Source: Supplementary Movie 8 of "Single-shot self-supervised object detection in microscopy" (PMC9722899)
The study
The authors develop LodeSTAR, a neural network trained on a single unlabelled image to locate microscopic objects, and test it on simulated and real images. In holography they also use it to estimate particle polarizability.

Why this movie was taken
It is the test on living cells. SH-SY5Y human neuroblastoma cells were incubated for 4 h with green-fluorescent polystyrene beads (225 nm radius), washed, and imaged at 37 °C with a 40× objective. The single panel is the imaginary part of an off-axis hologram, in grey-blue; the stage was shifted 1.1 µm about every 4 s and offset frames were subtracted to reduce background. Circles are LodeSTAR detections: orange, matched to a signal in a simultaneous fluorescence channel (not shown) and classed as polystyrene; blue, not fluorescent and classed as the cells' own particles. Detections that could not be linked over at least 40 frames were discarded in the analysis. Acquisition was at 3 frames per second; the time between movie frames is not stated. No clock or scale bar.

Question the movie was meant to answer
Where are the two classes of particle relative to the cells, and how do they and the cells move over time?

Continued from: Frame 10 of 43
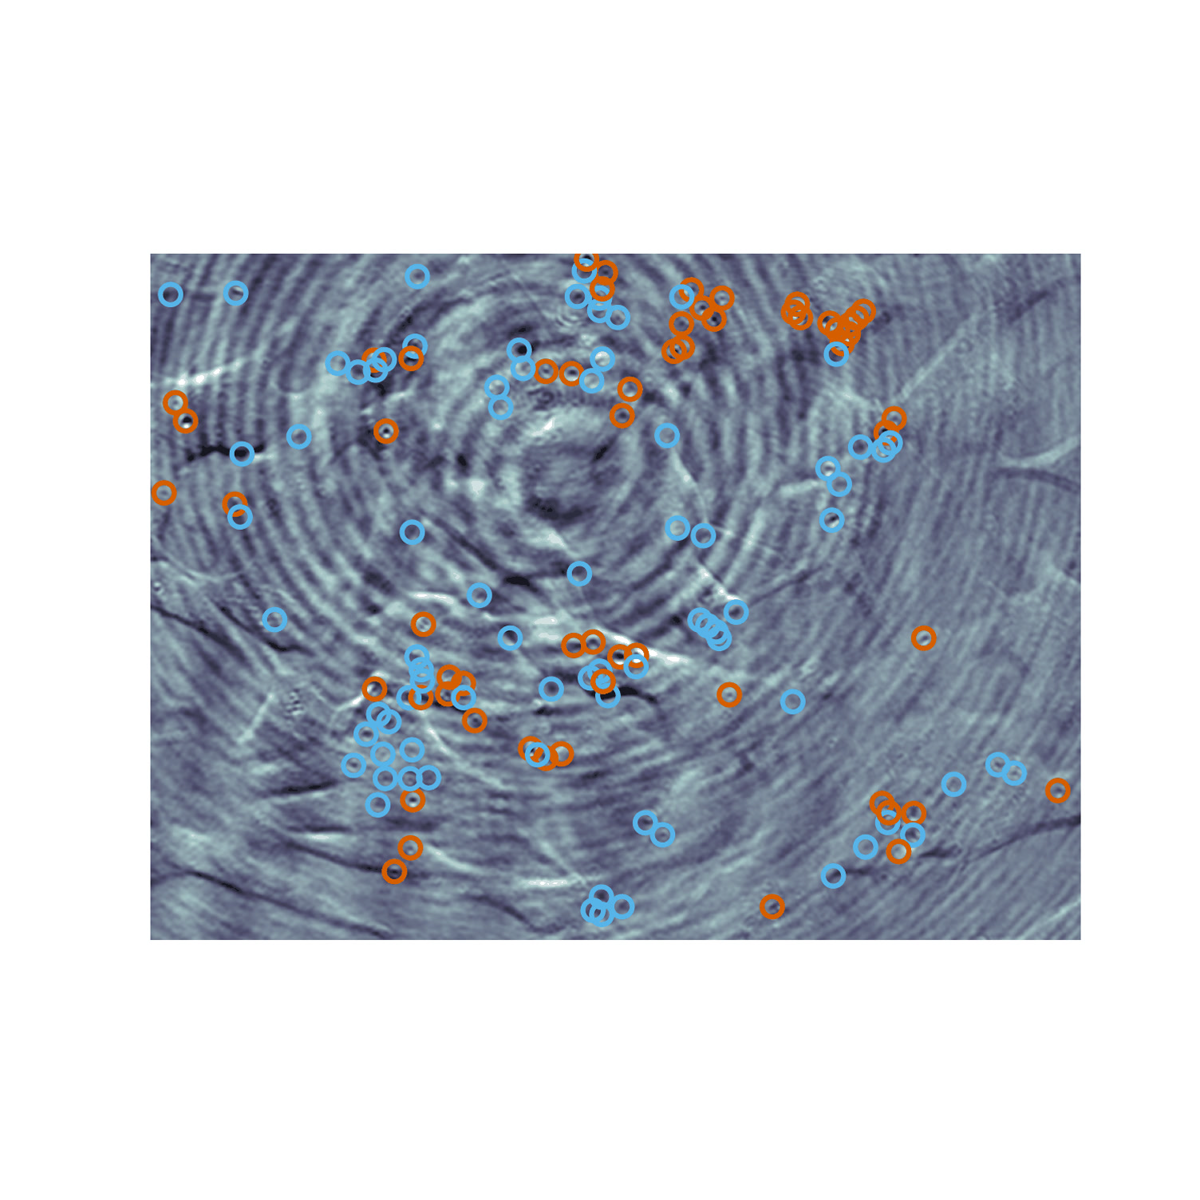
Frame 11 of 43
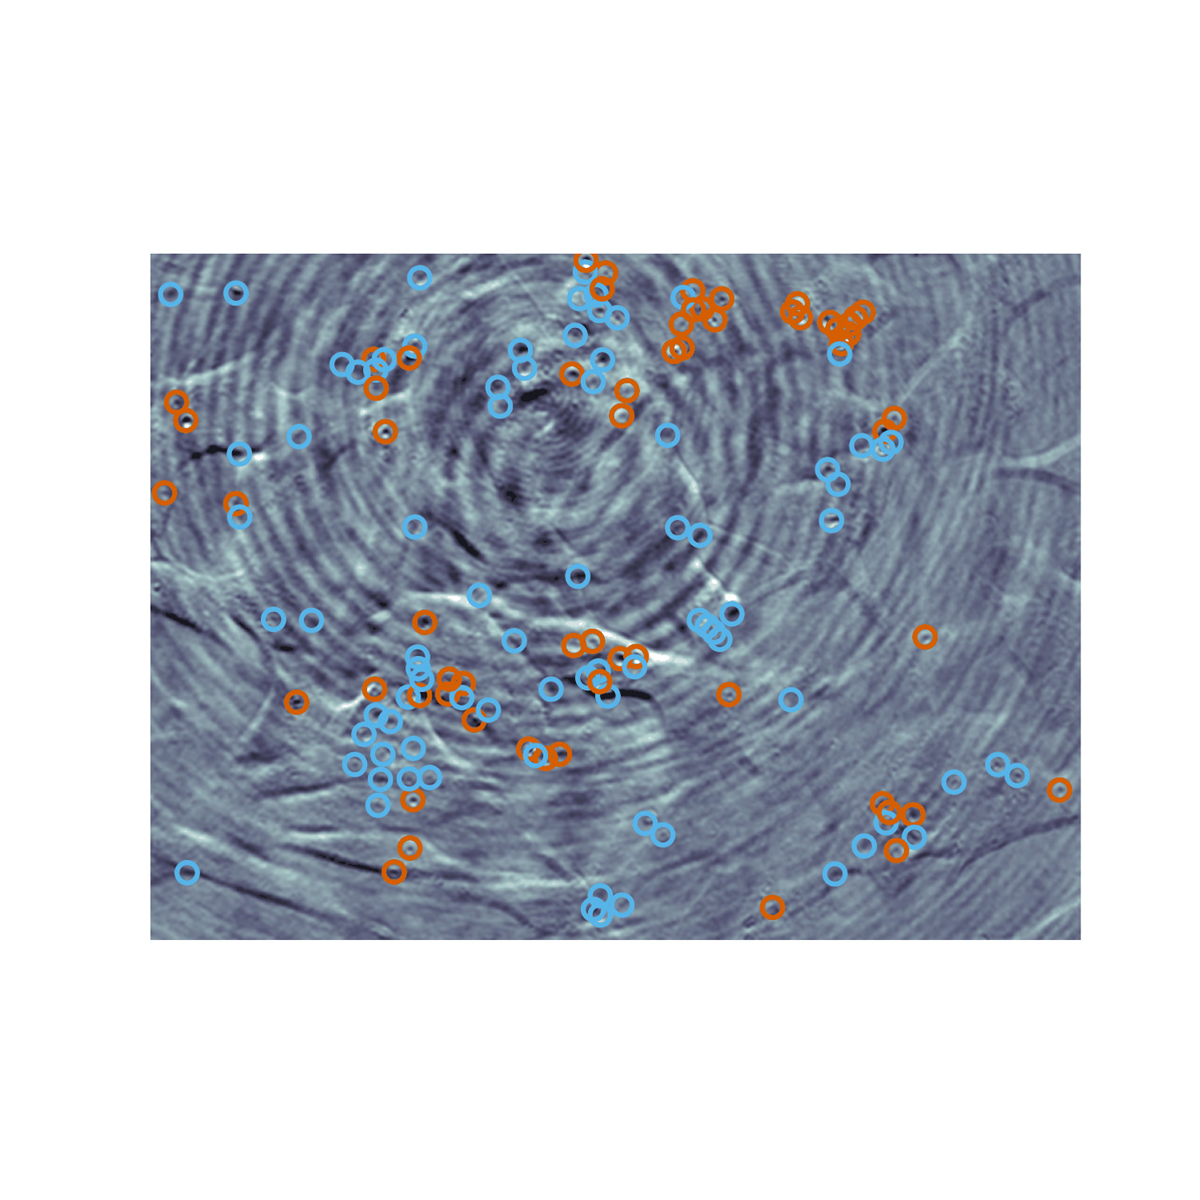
The cells still keep nearly all their cargo confined: the bead row under the long margin, the dense native group to its lower left and the right-hand bead clusters hold their arrangement, and no particle makes a directed run. The outermost native particle of the upper-left group, which earlier edged away from its neighbours, now shifts slightly back toward them. If real, that reversal suits tethered jiggling better than motor-driven transport, though it is near localisation error.

Two beads are newly marked, one just below that upper-left group and one left of the dense native group. The second sits on a granular spot already visible unmarked, so it was probably missed rather than freshly taken up. One bead mark among the upper cells disappears where the rings have shifted, which is probably lost detection rather than expulsion. About four more native marks appear without visible paths leading to them. The lower dark margin looks sharper without moving, so contrast changed rather than cell shape.

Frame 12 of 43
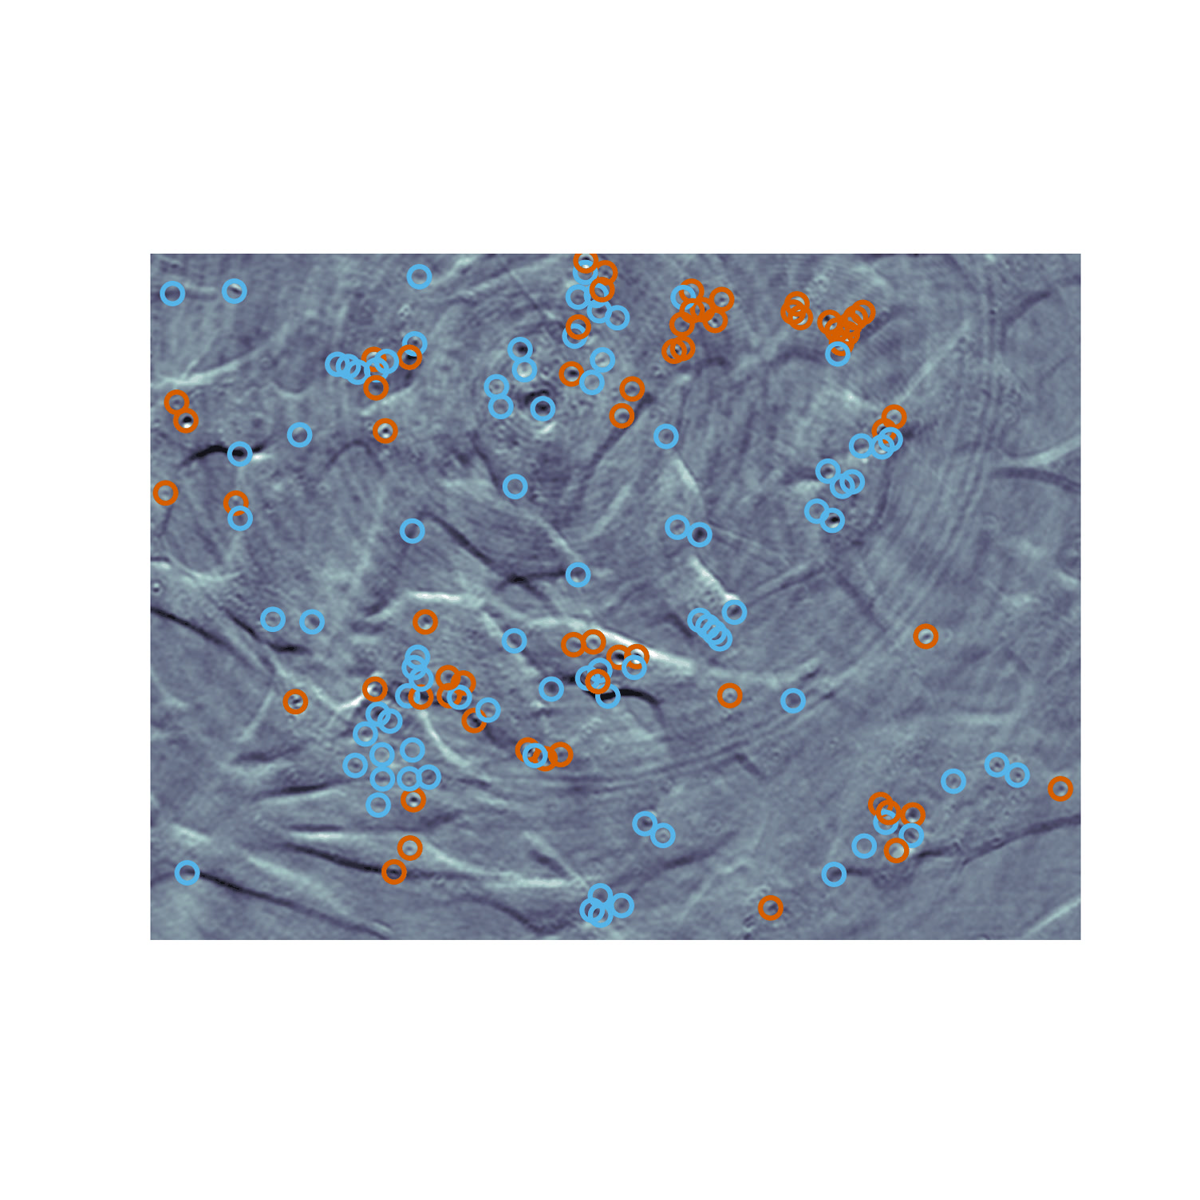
The cells still keep beads and native organelles largely confined: the bead row under the long margin, the dense native group and the lower bead trio barely move, and the clearer cell margins have not shifted. A bead among the upper cells steps sideways by about a fifth of a marker's width while its neighbour stays put, which could be a brief local displacement but is no sustained run.

In the upper-left group, the outermost native particle edges outward again as another is marked between it and its neighbour, so that reversal may be jiggling or swapped detections. Two more native marks join the loose file among the right-hand cells, beside existing ones, again suggesting a local organelle pool.

A bead mark appears against a native one among the upper cells, consistent with patchy detection rather than uptake or expulsion. As the rings fade, an isolated native mark on the bright long margin vanishes, so it may never have been a vesicle. A new one near the ring centre is equally doubtful.

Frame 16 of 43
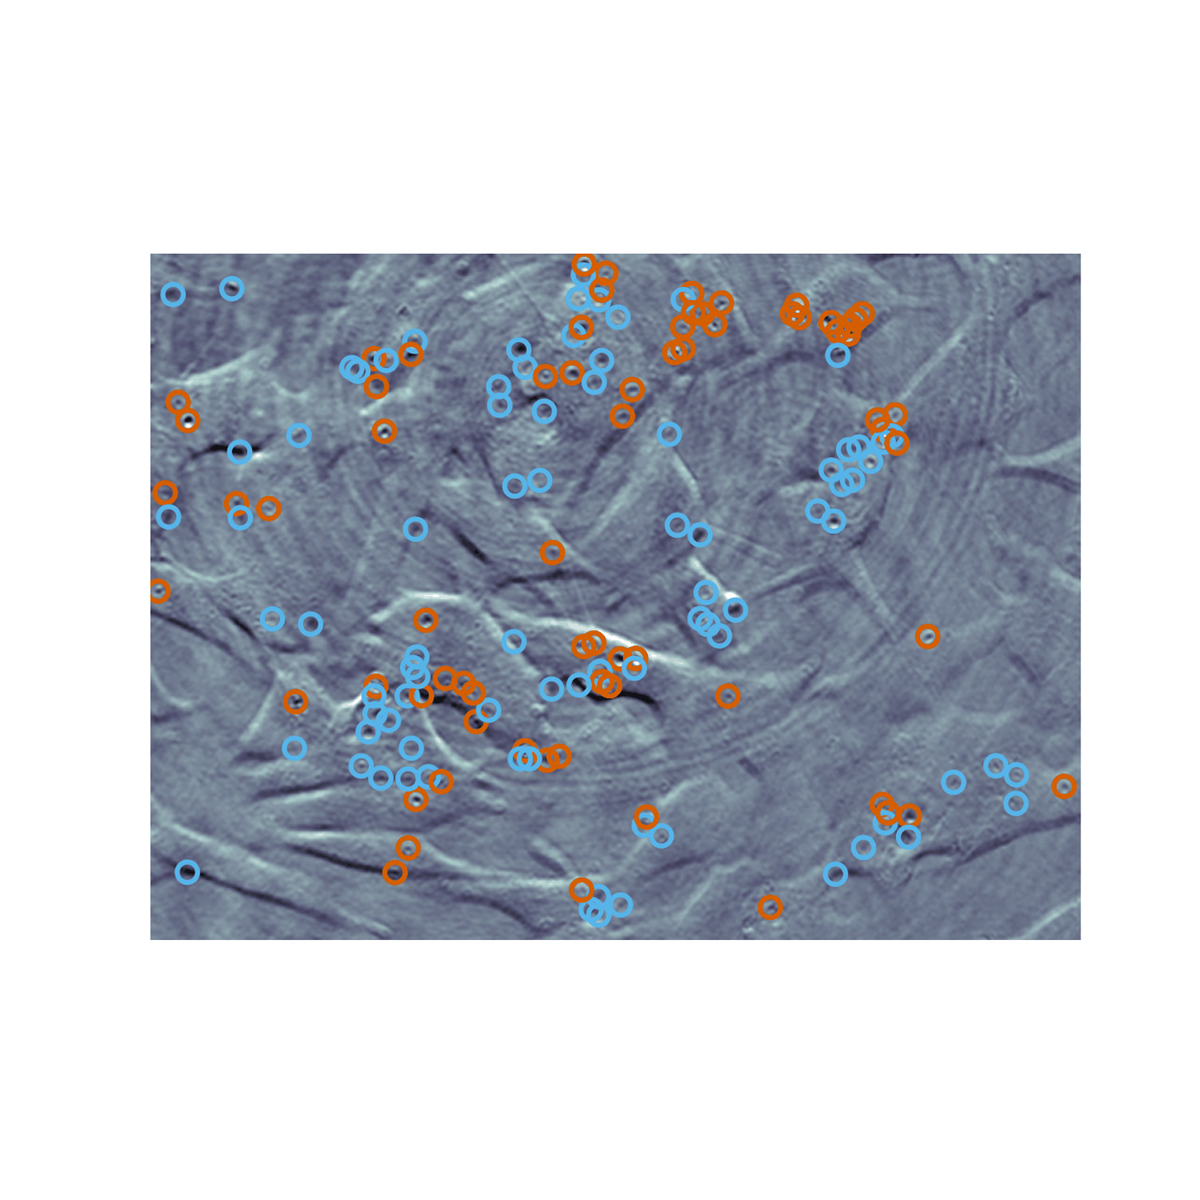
The cells still hold many beads and organelles in place, but a slow shared creep continues in the upper cells. The upper-right bead file is now about half a marker's width nearer the central cells than at the start, keeping much of its arrangement, and most particles around it go the same way. The lone far upper-left native particle has crept further, by about two thirds of a marker's width in all. Steadiness in one direction argues against jiggling alone; cell-body or cytoplasmic movement could carry the file, and slow transport the lone organelle.

At the left end of the row under the long margin, a bead sits nearly half a marker's width closer to its neighbour. That step is abrupt after a steady spacing, so it could be a brief hop within a crowded compartment or a swapped detection.

Several isolated beads are newly marked, including one left of the upper cells' beads and one above the long margin. They stay put through changing rings, so they are probably real beads missed before; fresh uptake is unlikely after washing. The native mark I doubted near the ring centre also persists as the rings fade, so it is probably a real granule.

The native pool in the right-hand cells looks denser, but without visible arrivals. In the upper-left file the outer native marks vanish abruptly, suggesting its earlier back-and-forth was partly unstable detection rather than jiggling.

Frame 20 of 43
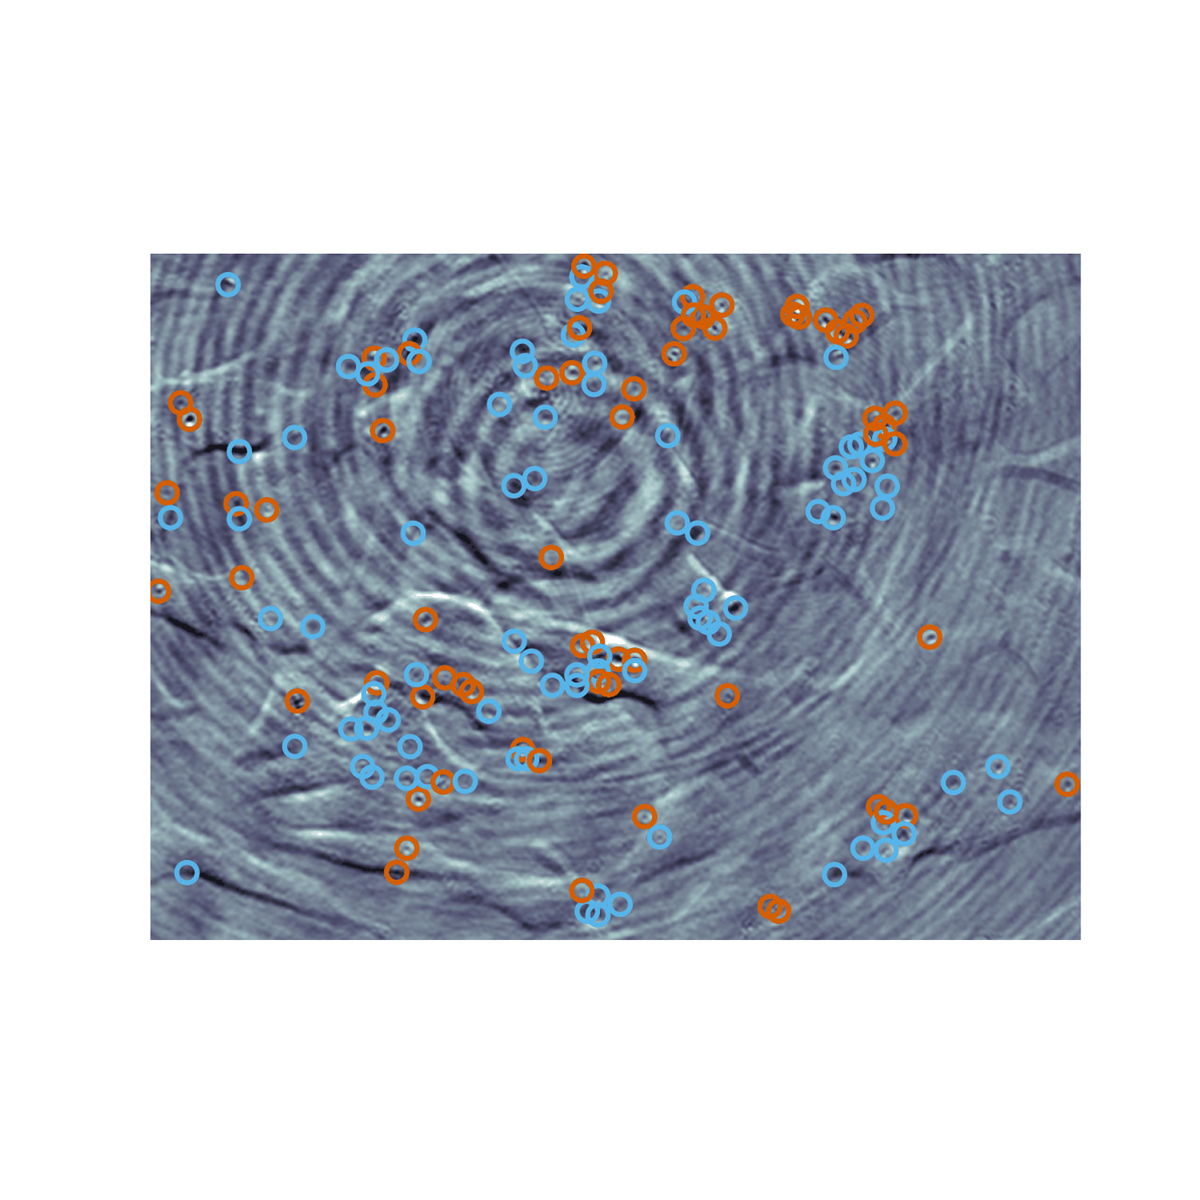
The cells continue to confine much of their cargo: the beads still marked in the row under the long margin, the native file at the cell edge and the pair near the ring centre move little, and most margins hold their shape. Among the lower-left cells, one native particle slips sideways by about a third of a marker's width toward another that has crept the opposite way since the start. Opposed movement within one neighbourhood suggests separate transport or local flow rather than drift of the whole cell. The upper-right bead file goes on creeping with its neighbours, now about two thirds of a marker's width from its start. No fast run appears.

In the dense native group left of the bead row, three closely spaced marks give way abruptly to one, with no visible approach or dispersal. That could be vesicles leaving focus or missed detections; fusion would need a visible merger. Nearby, the lower bead trio drops to two marks, equally weak evidence for bead loss.

One native mark beyond the lower edge of the right-hand pool persists through changing rings, so it is probably a real granule, extending the pool's known area rather than showing delivery. Upper-left native marks reappear beside the beads, strengthening the view that their earlier disappearance was unstable detection.

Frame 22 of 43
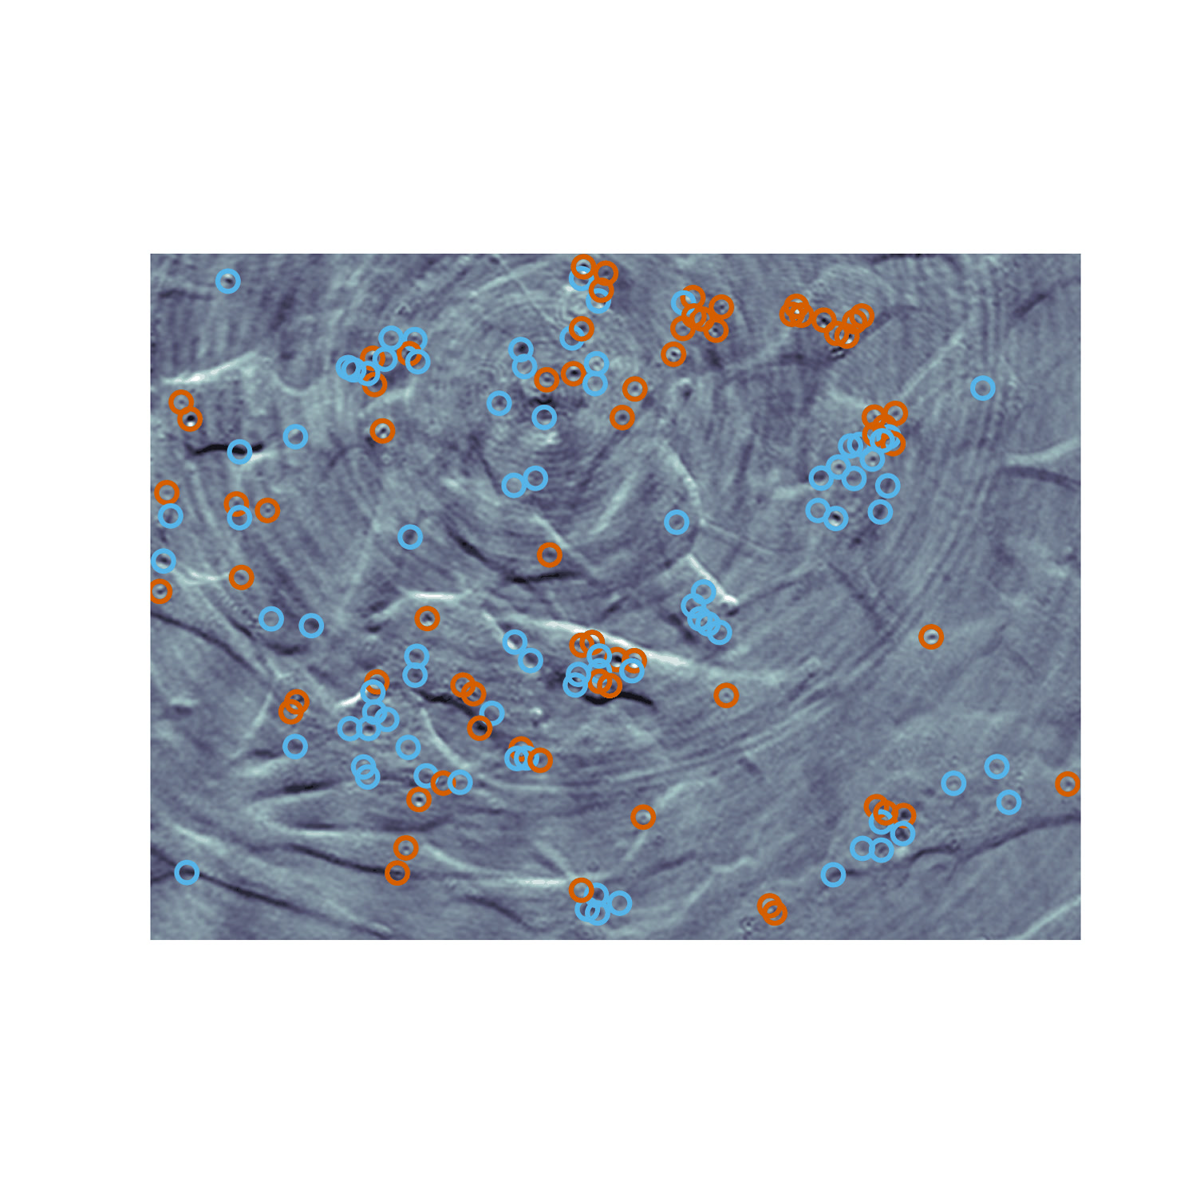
The cells still restrain most of their particles, with no traceable long-range run and no shift in margins as the rings weaken. The beads under the long margin and the native file near the bright process tip hold their arrangement. In the tight bead pair at the lower edge, one bead edges stepwise around its partner, changing the pair's orientation by less than a marker's width. That could be two beads turning within a shared compartment, but it is close to localisation error.

In the bead file above the short dark margin, two left-hand beads lose their marks as another appears beside the margin. All four originals were present just beforehand and no path joins old to new, so lost detection plus a previously missed bead is likelier than a jump. A companion beside the lone bead left of the dense native group persists once marked, probably a missed neighbour. Native marks appear and vanish elsewhere without visible arrivals, so they do not establish delivery or organelle turnover.

